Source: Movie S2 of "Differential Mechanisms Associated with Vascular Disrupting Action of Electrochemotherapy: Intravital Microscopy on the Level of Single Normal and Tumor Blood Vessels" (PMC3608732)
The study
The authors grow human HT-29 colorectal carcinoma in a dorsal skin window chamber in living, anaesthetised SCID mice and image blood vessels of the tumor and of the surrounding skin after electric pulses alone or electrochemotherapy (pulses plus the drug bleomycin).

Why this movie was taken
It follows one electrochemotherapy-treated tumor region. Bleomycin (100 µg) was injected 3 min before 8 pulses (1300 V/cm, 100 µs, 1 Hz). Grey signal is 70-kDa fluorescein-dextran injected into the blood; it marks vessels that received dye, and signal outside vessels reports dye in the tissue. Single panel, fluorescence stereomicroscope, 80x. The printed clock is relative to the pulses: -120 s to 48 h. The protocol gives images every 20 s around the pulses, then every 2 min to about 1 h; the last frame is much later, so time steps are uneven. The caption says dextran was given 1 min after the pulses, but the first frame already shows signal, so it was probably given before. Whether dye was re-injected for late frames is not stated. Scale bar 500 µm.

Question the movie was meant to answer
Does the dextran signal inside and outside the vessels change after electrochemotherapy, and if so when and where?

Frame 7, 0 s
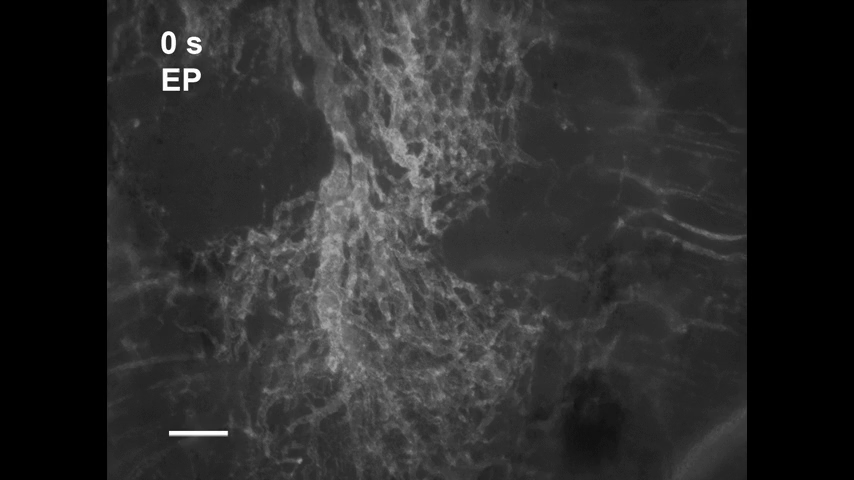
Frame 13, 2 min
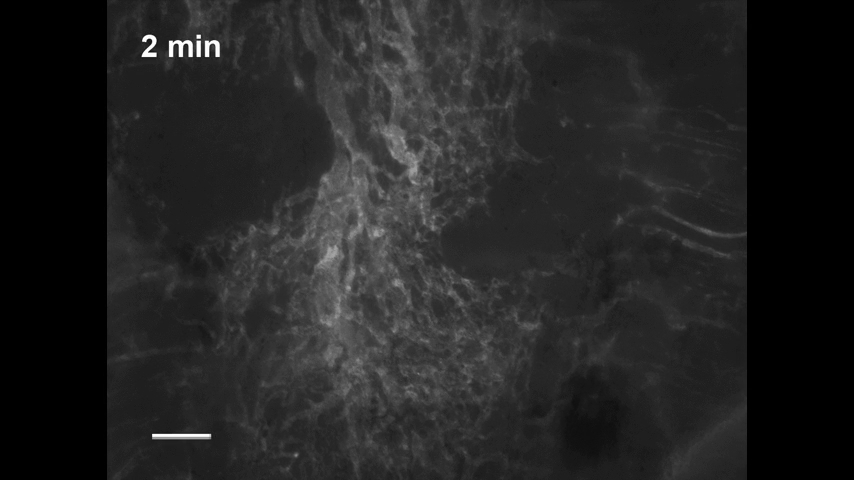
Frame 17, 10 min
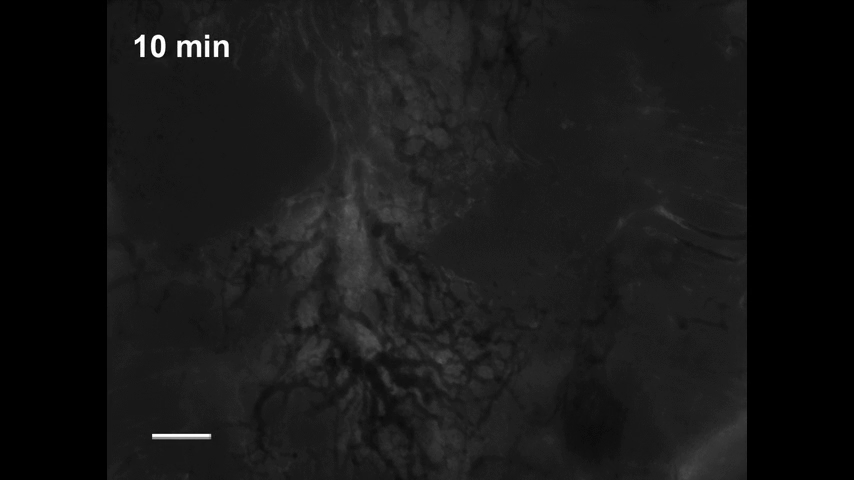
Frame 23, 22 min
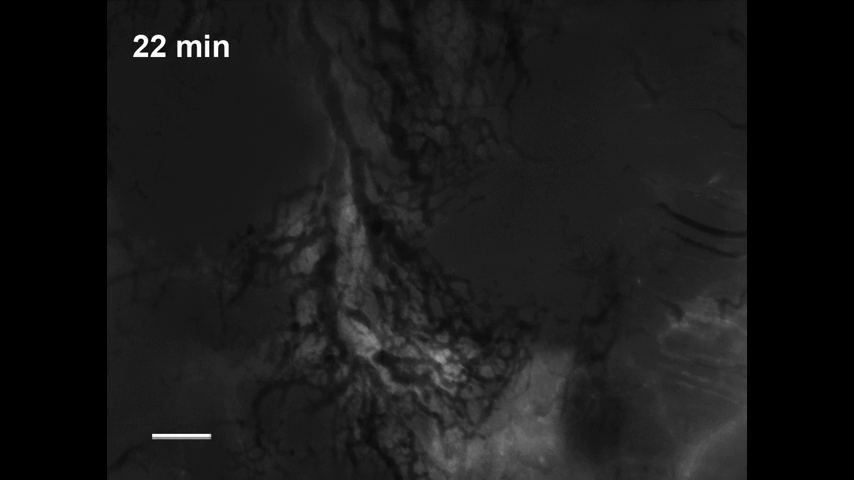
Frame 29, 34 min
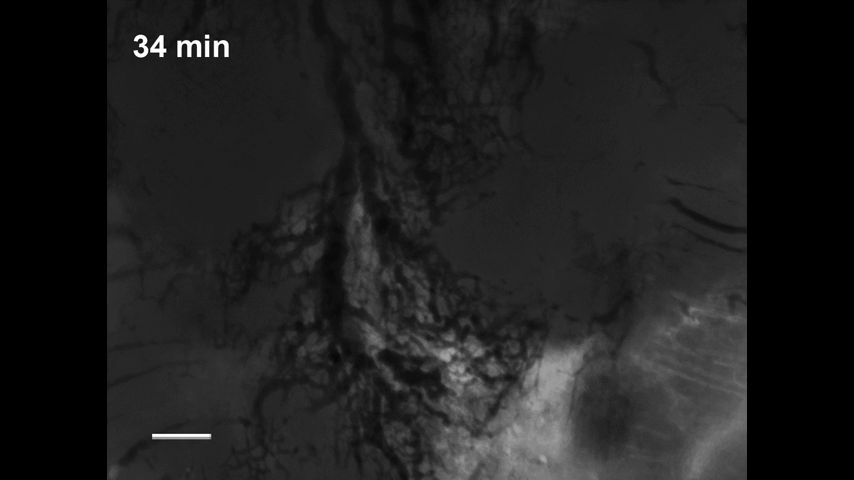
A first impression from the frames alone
Vessels become negative silhouettes rather than just emptying. From 4 min dye-filled vessels turn darker than the tissue around them, and a strongly filled thick vessel in the upper mesh lies where one of the darkest chains is seen by 12 min. Simple bleaching or loss of illumination cannot invert contrast. Red cells exclude dextran and absorb excitation light (established), so local loss of plasma through permeabilized endothelium could raise hematocrit until vessels jam (inference). This would be a self-sealing vascular lock that does not need lasting arteriolar constriction. Inflow of dye-poor blood against dye-marked tissue remains an alternative.

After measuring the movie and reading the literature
Pulsed vessels turn into dark silhouettes
Within about ten to twenty minutes of electrochemotherapy in this one tumor, about two thirds of the dye-bright vessel area became darker than the tissue around it, in some vessels by a slowly creeping front; whether packed red cells cause this was not tested.

What causes the dark vessels was not tested: nobody imaged red cells, hematocrit or a second dye here. What follows separates the seen from the inferred.

Seen. After pulses plus bleomycin, the vessel mesh of this one tumor does not simply fade. With motion corrected, 65% of bright mesh pixels are locally dark by 20 min, and the negative match is strongest at zero offset, so the same vessels invert. The thick vessel named by the first reader falls from 1.59 times its surroundings to 0.76 at 12 min. With masks fixed beforehand, vessels lose most of the signal while lower-mesh tissue gains some. Dimming steps exist but cannot reverse a sign, and the control movie opened never inverts. The switch repeats in both pulsed movies that begin with filled vessels, in 2 of 4 and 3 of 4 large pieces.

The change has an order. Lower mesh goes first, upper trunk last. In one skin vessel a sharp border creeps along the lumen, slowing from about 4 to 1 um per second. Ordered inversion appears in 20 of 93 segments, against about 7% expected by chance; most segments show none. Mesh vessels do not become narrower.

Inferred. Vessels that absorb light hold blood. Plasma dye leaking out, with little fresh plasma coming in, explains the loss, and a raised hematocrit is plausible. The same group saw stacked erythrocytes an hour after pulses in skin, and stacking was seen later in electrochemotherapy-treated sarcoma. But the darkness itself is ordinary: vessel pixels in Movie S4 that never brightened are about as dark (0.71 against 0.65), and large skin vessels darken although the authors report returning flow. So 'dark' does not establish 'jammed', and 'jammed' does not establish a self-sealing lock. Dye-poor blood at normal hematocrit is the main rival; thin bright lines later in the same field speak weakly against it.

Source paper. Figs 2, 4, 5A and 7 show dark vessels, Fig 7B the switch itself, but the text never discusses them and explains the lock by arteriole constriction. Fig 6 counts only dye-filled vessels. The statement that no tumor vessel leaked in this movie fits poorly with the early tissue gain (1.57 to 2.00), though out-of-focus light and a drifting reference limit that. Bleomycin is not needed.

Verdict: a real, repeated observation; the mechanism is only partly supported and of a known kind. What remains new is the minute-scale order and the slow fronts. Labelled red cells with a second dye at 10 min would decide.

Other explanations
R1 Dye-poor blood at normal hematocrit enters or remains (about 30%, overlapping the best reading's normal-hematocrit half). For: depth equals never-filled vessels; fronts. Against: dye persists about an hour in controls (Fig 1A), other mice; bright lines later in this field.
R2 Only the surroundings brighten (under 5%). Against: vessel/hole ratio itself falls.
R3 Bleaching, exposure, focus, drift (under 3%). For: dimming steps. Against: zero-offset sign reversal, region-dependent timing, absent in S1.
R4 Vessels emptied by collapse (under 10%). Against: dark chains are not narrower in the mesh (6.3 vs 5.7-6.0 px); skin vessels 7.0 vs 5.0 and 6.0 vs 6.5 px, the second slightly narrower. Upstream constriction as the cause of the stall remains fully possible and is the authors' view.
R5 Dye quenching or uptake: no evidence either way.
R6 Bleomycin as the cause: not needed; pulses alone give dark vessels in S3 and S6.

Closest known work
PMC3464392 (opened, passages) is nearest: same group, dextran in mouse skin window after pulses; vascular lock, leakage, 'stacking of erythrocytes' and narrowed lumen at 1 h by histology. Same: leak plus erythrocyte stacking after pulses. Differs: normal skin, other pulse protocol, no inversion or jam mechanism in the passages read.
PMC2361464 (opened, passages): electrochemotherapy of mouse sarcoma at the same field strength; rounded endothelium and narrowed lumen at 1 h, vessels stacked with erythrocytes at later times (8 h). Differs: fixed tissue, later.
PMC5048165 (opened, passages): nanosecond pulses collapse perfusion in glioblastoma xenografts with or without dye leak; no silhouettes found in the passages.
Listings only: PMC4368817, PMC10519276, PMC2858664, PMC2362794.
Left as new: the minutes-scale timing, regional order and slow fronts of the inversion in a living tumor.

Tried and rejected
Wash-in starting at the trunk: the upper trunk inverts last, though flow direction is unknown. Darkness as proof of hemoconcentration: depth matches never-filled vessels. Narrowing: not seen in the mesh. Fronts as the general rule: 73 of 93 segments lack one, and the second hand-traced vessel had no clean front; the displaced-map null is approximate. A gap mask chosen from frame 22 was biased and replaced. Main-movie ratios in a check after frame 26 are unregistered and not used. S6 after frame 3 could not be registered and saturates.

